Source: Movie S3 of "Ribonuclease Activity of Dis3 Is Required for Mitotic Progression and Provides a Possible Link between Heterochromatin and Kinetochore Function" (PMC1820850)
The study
The authors work with the fission yeast Schizosaccharomyces pombe and a cold-sensitive mutant, dis3-54, in the gene for Dis3, a ribonuclease subunit of the RNA-processing exosome. They ask what part Dis3 plays in cell division, using live imaging, fixed-cell staining, genetics and RNA assays.

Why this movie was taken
It is the 33°C recording (permissive temperature) of living dis3-54 cells; companion movies show the same mutant at 20°C (restrictive temperature). The cells carry a chromosomally integrated GFP-tagged α2-tubulin (Atb2) under the inducible nmt1 promoter, so GFP marks microtubules. Single greyscale panel, with GFP signal appearing bright and the cell outlines also visible. Confocal microscope with temperature control. The paper states images were taken every 30 s for about 90 min; the file has 70 frames, and whether each frame is one time point is not stated. No clock, scale bar or label is seen in the first and last frames.

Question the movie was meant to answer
How do the microtubules in a dis3-54 cell change in arrangement, length and position over time at 33°C?

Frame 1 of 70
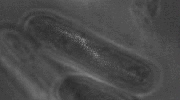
The fission yeast cell is a rod that grows at its tips and divides across its middle, and it rebuilds its microtubules each cycle. In interphase, wild-type cells are known to keep a few antiparallel bundles along the long axis. Their minus ends overlap near the nucleus while plus ends grow and shrink toward the tips, centring the nucleus and delivering polarity factors. At mitosis these bundles disassemble and tubulin goes into a spindle inside the closed nucleus, which aligns the chromosomes and then elongates to separate them. Here GFP-Atb2 reports that tubulin. Dis3, an exosome ribonuclease, processes RNA, so any effect on microtubules could be indirect. At 33°C, the dis3-54 cell should show how well the mutant manages when permissive, for comparison with 20°C.

This cell is probably in interphase: its microtubules form a long, slightly bent array along the cell axis, strongest around mid-cell and fading toward both ends, with weak signal reaching toward one tip. The stronger middle fits overlapping bundles beside the nucleus, though the grainy signal does not resolve single filaments. An elongating anaphase spindle is a less likely alternative, since the array tapers without distinct poles; no septum is visible. Later frames should decide.

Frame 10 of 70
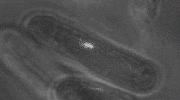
The cell has probably entered mitosis, moving its tubulin from the long interphase array into a short spindle. The axial bundles thin to near invisibility first; then GFP-Atb2 reappears as a weak patch near mid-cell and condenses over the last few frames into a compact, intense bar lying roughly along the cell axis. In wild-type cells, Cdk1 activation is known to destabilise cytoplasmic microtubules as the duplicated spindle pole bodies enter the nuclear envelope and nucleate microtubules inside the nucleus. The freed tubulin, packed into many overlapping short filaments, would explain so intense a signal in so small a space.

A faint curved filament toward one tip suggests that some cytoplasmic microtubules remain. Focus drift may exaggerate the intervening dimming, since the cell outline also softens and then sharpens, but it would not turn a long array into a short bar. This supports the earlier interphase reading. Poles and chromosomes are not resolved, so bipolarity is still a guess; later elongation would confirm it.

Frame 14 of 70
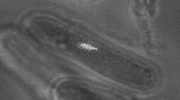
The mitotic spindle has probably formed and lengthened slightly, then paused: GFP-Atb2 stretches from a compact patch into a narrower, tilted bar by the second frame of the interval, then gains little further length. At roughly one-seventh of the cell's length, it would be about 2 µm if the cell is near a typical dividing length, which fits a prophase-to-metaphase spindle. In wild-type cells, kinesin-5 (Cut7) is known to slide antiparallel microtubules and push the spindle poles apart, after which forces balance while kinetochores attach. That may underlie the slowing here, though neither motors nor chromosomes are visible.

The spindle stays near mid-cell and keeps its signal, so it is not collapsing in this 33°C cell. One end is thinner in the current frame, but a pole or astral microtubule is not resolved. The curved cytoplasmic filament is no longer seen; it may have depolymerised, but a neighbouring cell's filament fades too, so focus drift could explain the loss.

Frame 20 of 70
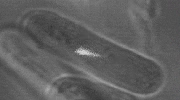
The cell most likely still holds its spindle in a pre-anaphase state. The GFP-Atb2 bar lengthens only modestly and unevenly, from about one-seventh to one-sixth of cell length, with a brief shortening along the way. In wild-type cells, anaphase B is known to stretch the spindle steadily across the cell, and nothing like that appears here. Slow net lengthening fits outward sliding by kinesin-5 largely balanced by inward forces while kinetochores attach, though this movie shows neither.

The spindle is mobile: it tilts toward the long axis, swings back, and drifts from one side of the cell to mid-width, staying near mid-cell. The nucleus probably carries it, since the outline hardly moves during most of this drift.

The spindle's signal is now heavier at one end, tapering toward the other. Unequal microtubule numbers could cause this, but so could tilt out of the focal plane; the taper precedes the final refocus. Astral microtubules remain unresolved.

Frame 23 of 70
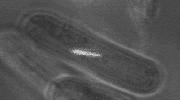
The spindle lengthens again, from about one-sixth to one-fifth of cell length, with most of the gain by the second frame and little in the last. GFP-Atb2 now forms a slimmer, straighter bar. Sliding of antiparallel microtubules would produce this shape, with kinesin-5 a likely driver. If this cell has a typical dividing length, the spindle is roughly 2.5-3 µm, which fits late metaphase or the very start of anaphase B. The gain is too small and brief to call anaphase.

The growth is lopsided: the heavier end advances toward its cell tip while the thinner end barely moves, so the spindle probably shifts slightly as it extends. It still lies oblique to the long axis.

The thinner end gains signal while a milder taper persists. Part of the earlier imbalance, and some of this lengthening, may therefore reflect the spindle levelling into the focal plane rather than new polymer.

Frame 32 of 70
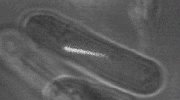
The spindle has probably begun anaphase B. GFP-Atb2 marks a bar held near one-fifth of cell length through most of the interval, then lengthening to nearly one-third over the last three frames. This is the fastest sustained growth since the spindle formed, and both ends move outward, so the spindle is now extending rather than merely shifting. In wild-type cells, APC/C activation is known to trigger securin destruction and separase-driven loss of cohesion; midzone motors then slide antiparallel microtubules apart while plus ends grow. A similar release of force balance would explain plateau then extension, though chromosomes are not visible here. If so, this dis3-54 cell has got through its metaphase hold at 33°C.

The bar does not thin as it extends: it keeps its width, and its total signal rises by about half as it lengthens. New polymer could supply this, but a refocus at the last frame would also raise the signal. The signal spreads more evenly toward the thinner end. Before extending, the spindle swings further from the long axis, then partly back; astral microtubules remain unresolved.

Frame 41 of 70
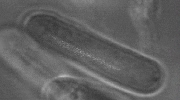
The cell is now clearly in anaphase B, which confirms the earlier tentative call. The spindle lengthens steadily, without pause or collapse, from just under one-third to about half of cell length, and both ends advance by similar amounts toward opposite tips. In wild-type cells, kinesins slide the antiparallel midzone microtubules while Ase1 crosslinks them and plus-end growth maintains overlap; similar machinery probably acts here. If the cell is about 14 µm long and frames are 30 s apart, the rate is roughly 0.7 µm/min, close to wild-type values.

The spindle also swings from oblique to almost parallel with the long axis. Side walls may guide the lengthening nucleus, with astral microtubules possibly helping, though none is resolved. Alignment would carry the chromosome sets toward opposite cell halves.

GFP-Atb2 becomes a much fainter line, as expected when fewer overlapping microtubules span more distance, but bleaching and final defocus probably exaggerate this. The dimming is therefore not evidence of disassembly. No septum or midzone-derived microtubule array is visible yet.

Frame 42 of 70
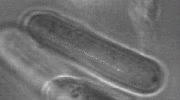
The cell remains in anaphase B, with a continuous spindle spanning about half its length. The spindle's ends move no more than the uncertainty in locating them, so this single step shows neither further elongation nor a stall. At the rate estimated earlier, one frame would add only a few tenths of a micron.

GFP-Atb2 now forms a narrower, nearly straight line, as expected of a thin bundle under little bending, but the cell outlines sharpen at the same time, so refocusing explains most of the narrowing. A small concentration of signal at the end nearer one tip may mark a spindle pole, where microtubule minus ends gather; seen once, it is only a hint. The half toward the opposite tip is fainter, probably because the spindle tilts out of the focal plane rather than because it is losing microtubules there. Astral microtubules and a septum are still not seen.

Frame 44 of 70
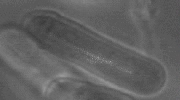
The spindle is still in anaphase B and extending: its end in the half nearer the stronger-signal side advances toward its cell tip in both steps, by about 7% of cell length in total, so the unchanged length at frame 42 was not a stall. If frames are 30 s apart in a 14 µm cell, this one end moves near 1 µm/min, well above the roughly 0.4 µm/min that either end averaged earlier in anaphase. A faint tip coming into focus probably accounts for some of that gain, so a true acceleration is not established. The opposite end is too faint to show whether it moved too.

GFP-Atb2 is now strongest and broadest near the cell middle, with a short, faint strand beside the main bundle. Overlapping midzone microtubules could concentrate tubulin there. Alternatively, the strand may be early nucleation from equatorial organising centres, which in wild-type cells build the post-anaphase array. The cell outlines soften as this appears, so a focal shift could also explain it. The concentrated spot at the advancing end has not persisted, weakening its reading as a spindle pole. No septum is visible.

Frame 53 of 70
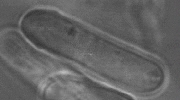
The cell has probably completed anaphase B and dismantled its spindle. GFP-Atb2 first extends toward both tips, still strongest at mid-cell. It then fades to a faint line with weak patches near the two ends, and only those patches, about 70% of cell length apart, remain before they too fade. In wild-type cells, the midzone is known to disassemble once the spindle nears full length, leaving separated poles with the daughter nuclei. The patches fit tubulin around such poles, though the nuclei are not visible.

The outlines show that focus shifts as the spindle vanishes, which could hide a thin bundle, and bleaching adds to this. Still, no continuous spindle reappears when focus shifts again.

A tiny spot with a faint strand now lies near mid-cell. It may be a post-anaphase array starting at equatorial organising centres, or a spindle remnant. The mid-cell signal at frame 44 was more likely spindle midzone, since it disappeared with the spindle. No septum is visible.

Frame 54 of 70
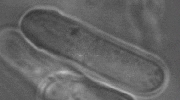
The cell's spindle is still absent, and the only tubulin that stands out lies near mid-cell, as expected between spindle breakdown and rebuilding of the cytoplasmic microtubules. The single GFP-Atb2 spot is replaced by two faint, short streaks, roughly a tenth of cell length apart and on either side of the earlier position. No line rejoins the two cell halves. How much polymer the cell really has cannot be judged, because GFP signal now barely rises above the transmitted-light image; sparse or dim cytoplasmic microtubules could be present and unseen.

In wild-type cells, γ-tubulin complexes gather at the medial division ring and nucleate the post-anaphase array. The streaks could be its first short microtubules, but they lie inside the cytoplasm and are separated more along the cell than across it, so they do not outline a ring. Fragments of the old midzone moving apart, or short filaments crossing the focal plane, remain possible. With signal this weak, one step cannot separate growth from movement. No septum is visible.

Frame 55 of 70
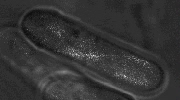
The cell has probably already begun rebuilding its cytoplasmic microtubules after mitosis. GFP-Atb2 now shows several grainy tracts: the strongest crosses mid-cell and continues as a faint line into one half, where two more lie near opposite sides, while a weaker tract lies in the other half. Separate tracts in both halves fit a returning interphase-like network better than one leftover spindle, though single bundles are not resolved.

The whole network is unlikely to have polymerised in one frame. The transmitted-light image loses about half its brightness while the grain inside the cell rises two- to fourfold and the background outside it does not, so the detection balance between GFP and transmitted light probably changed and exposed microtubules that were already there. The time of spindle breakdown and of first regrowth is therefore less certain.

The strongest tract overlaps the earlier streaks, so those may have been its most visible parts. In wild-type cells, equatorial organising centres nucleate microtubules here, but the tract runs lengthwise and does not outline a ring. No septum is visible.

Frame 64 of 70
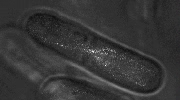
The cell is most likely building its post-anaphase array and has started a septum. GFP-Atb2 gathers into a compact, intense cluster at mid-cell by frames 57-58, at first lying across the cell rather than along it, then sends tracts lengthwise into both halves within about three frames; one reaches toward a side wall near a tip. This favours nucleation at the division plane over a leftover spindle, so the network is better called post-anaphase than interphase-like. In wild-type cells, equatorial organising centres on the contractile ring first polymerise microtubules in the ring plane, and lengthwise bundles follow minutes later (PMC10047812). The order here is similar, though a ring is not resolved in this one plane.

Small dark notches project from both side walls beside the cluster by about frame 58 and persist, as expected of a young septum.

The tracts change angle between frames, so the array is dynamic, though filaments entering and leaving focus would look similar. The focus then weakens, leaving a fork into one half and a dotted line into the other. The outline shifts and refocuses at that point, so disassembly is uncertain.

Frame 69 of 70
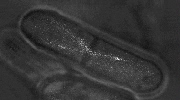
The cell is deepening its septum from both sides while its post-anaphase array still runs through the opening. The two bands at mid-cell lengthen inward between frames 65 and 69, and the darker one more than doubles in contrast. The side walls themselves do not sharpen over these frames, so better focus does not explain the change. The remaining gap probably falls to about a tenth of cell width, but tubulin signal fills it, so the rate of closure cannot be measured well. In wild-type cells, septum ingression starts slowly during anaphase B and speeds up after the spindle breaks down (PMC5993333); the septation initiation network drives it, with glucan synthases laying down wall behind the contracting ring.

GFP-Atb2 stays concentrated near the gap, supporting medial nucleation. Tracts first favour one daughter half, forking there by frame 66, then strengthen in the other; by frame 69 one bent tract passes through the gap. Growth, shrinkage and pivoting could explain this, as could filaments changing focal plane. Spindle disassembly, array formation and septation therefore all proceed in this dis3-54 cell at 33°C, but the daughters have not visibly separated.

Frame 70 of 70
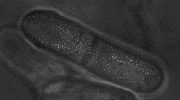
The dividing cell may be starting to split its post-anaphase array between the two daughter halves, but one frame cannot establish this. The bent GFP-Atb2 tract that ran through the septal gap is no longer continuous: only scattered grains remain there, while broader signal lies in both halves, as two patches in one and a lengthwise tract set back from the septum in the other. The loss is mainly at mid-cell; each half keeps most of its signal. In wild-type cells, the medial array is known to disassemble as the ring constricts, and each daughter then builds interphase bundles.

The cell outline hardly changes at this step, so refocusing of the whole cell is not needed to explain the loss. A thin bundle could still have pivoted out of the focal plane, as tracts have changed angle between frames before. The septal bands persist from both side walls, but further closure cannot be measured, and the daughters remain joined. At 33°C, this dis3-54 cell has therefore assembled and elongated a spindle, probably dismantled it, rebuilt microtubules and begun septation; the recording ends before separation.

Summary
Fission yeast reuses one tubulin pool for successive jobs: axial interphase bundles, a spindle inside the closed nucleus, then a post-anaphase array at the division site. This dis3-54 cell does so at 33°C. GFP-Atb2 marks a long axial array at frame 1, probably interphase. By frame 10 that array has given way to a compact spindle, which lengthens to about one-fifth of cell length by frame 23 and then holds there, probably while kinetochores attach. Anaphase B begins around frames 30–32, and the spindle reaches half of cell length by frame 41. It extends further, until patches near its ends lie about 70% of cell length apart, and was probably dismantled around frames 47–50. Tracts appear in both halves by frame 55, a medial focus and small septal notches form by about frame 58, and the septal bands deepen through frame 69. The daughters are still joined at frame 70.

The two 20°C recordings of this study hold about 200 frames each, which fits 30 s per frame over roughly 90–100 min, so this 70-frame recording probably covers about 35 min. The spindle then lasts about 20 min, against about 25 min in wild type at 28°C (PMC5993333), and its 0.7 µm/min elongation, at an assumed cell length of 14 µm, is close to the wild-type 0.75 µm/min (PMC6517423).

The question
The movie answers this partly, and clearly for the spindle. Microtubules change from a long axial array (frame 1) to a short, oblique mid-cell bar (frames 10–29), growing from about one-twelfth to one-fifth of cell length. The bar then elongates in both directions while aligning with the long axis, reaching about half of cell length (frames 32–42) and extending further after frame 44. Later microtubules gather at mid-cell and reach into both halves (frames 58–69). Spindle elongation therefore proceeds at permissive temperature without visible collapse. Spindle breakdown and the first regrowth are less certain because focus and detection change (frames 45–55). In the two 20°C companions, the spindle or its separated ends span less than half of cell length at the end of about 100 min, and no septum is visible. Cold alone slows mitosis, and one cell without wild type at either temperature cannot show that Dis3 function is normal at 33°C.

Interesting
First, the short spindle sits obliquely, swings, and aligns only during anaphase B. Side walls may guide the elongating nucleus, or astral microtubules may orient it. I am confident of the swing, not the cause. Imaging spindle poles and nuclear envelope in 3D, in wild type and mutant, with astral microtubules severed by laser, would test this.

Second, the early spindle carries more GFP-Atb2 at one end (frames 20–30). Its two poles may nucleate unequally, but tilt is equally plausible. Z-stacks with a pole marker and γ-tubulin would separate these; confidence is low.

Third, microtubules appear to cross the closing septal gap (frame 69), then lose continuity there (frame 70). The ring may displace the array, or the array may disassemble first. The cell outline hardly changes, so whole-cell refocusing is unlikely, but a bundle could have pivoted out of plane. I am fairly sure of the overlap, less so of the break. Imaging myosin II with tubulin, and stalling ring constriction, would show which comes first.

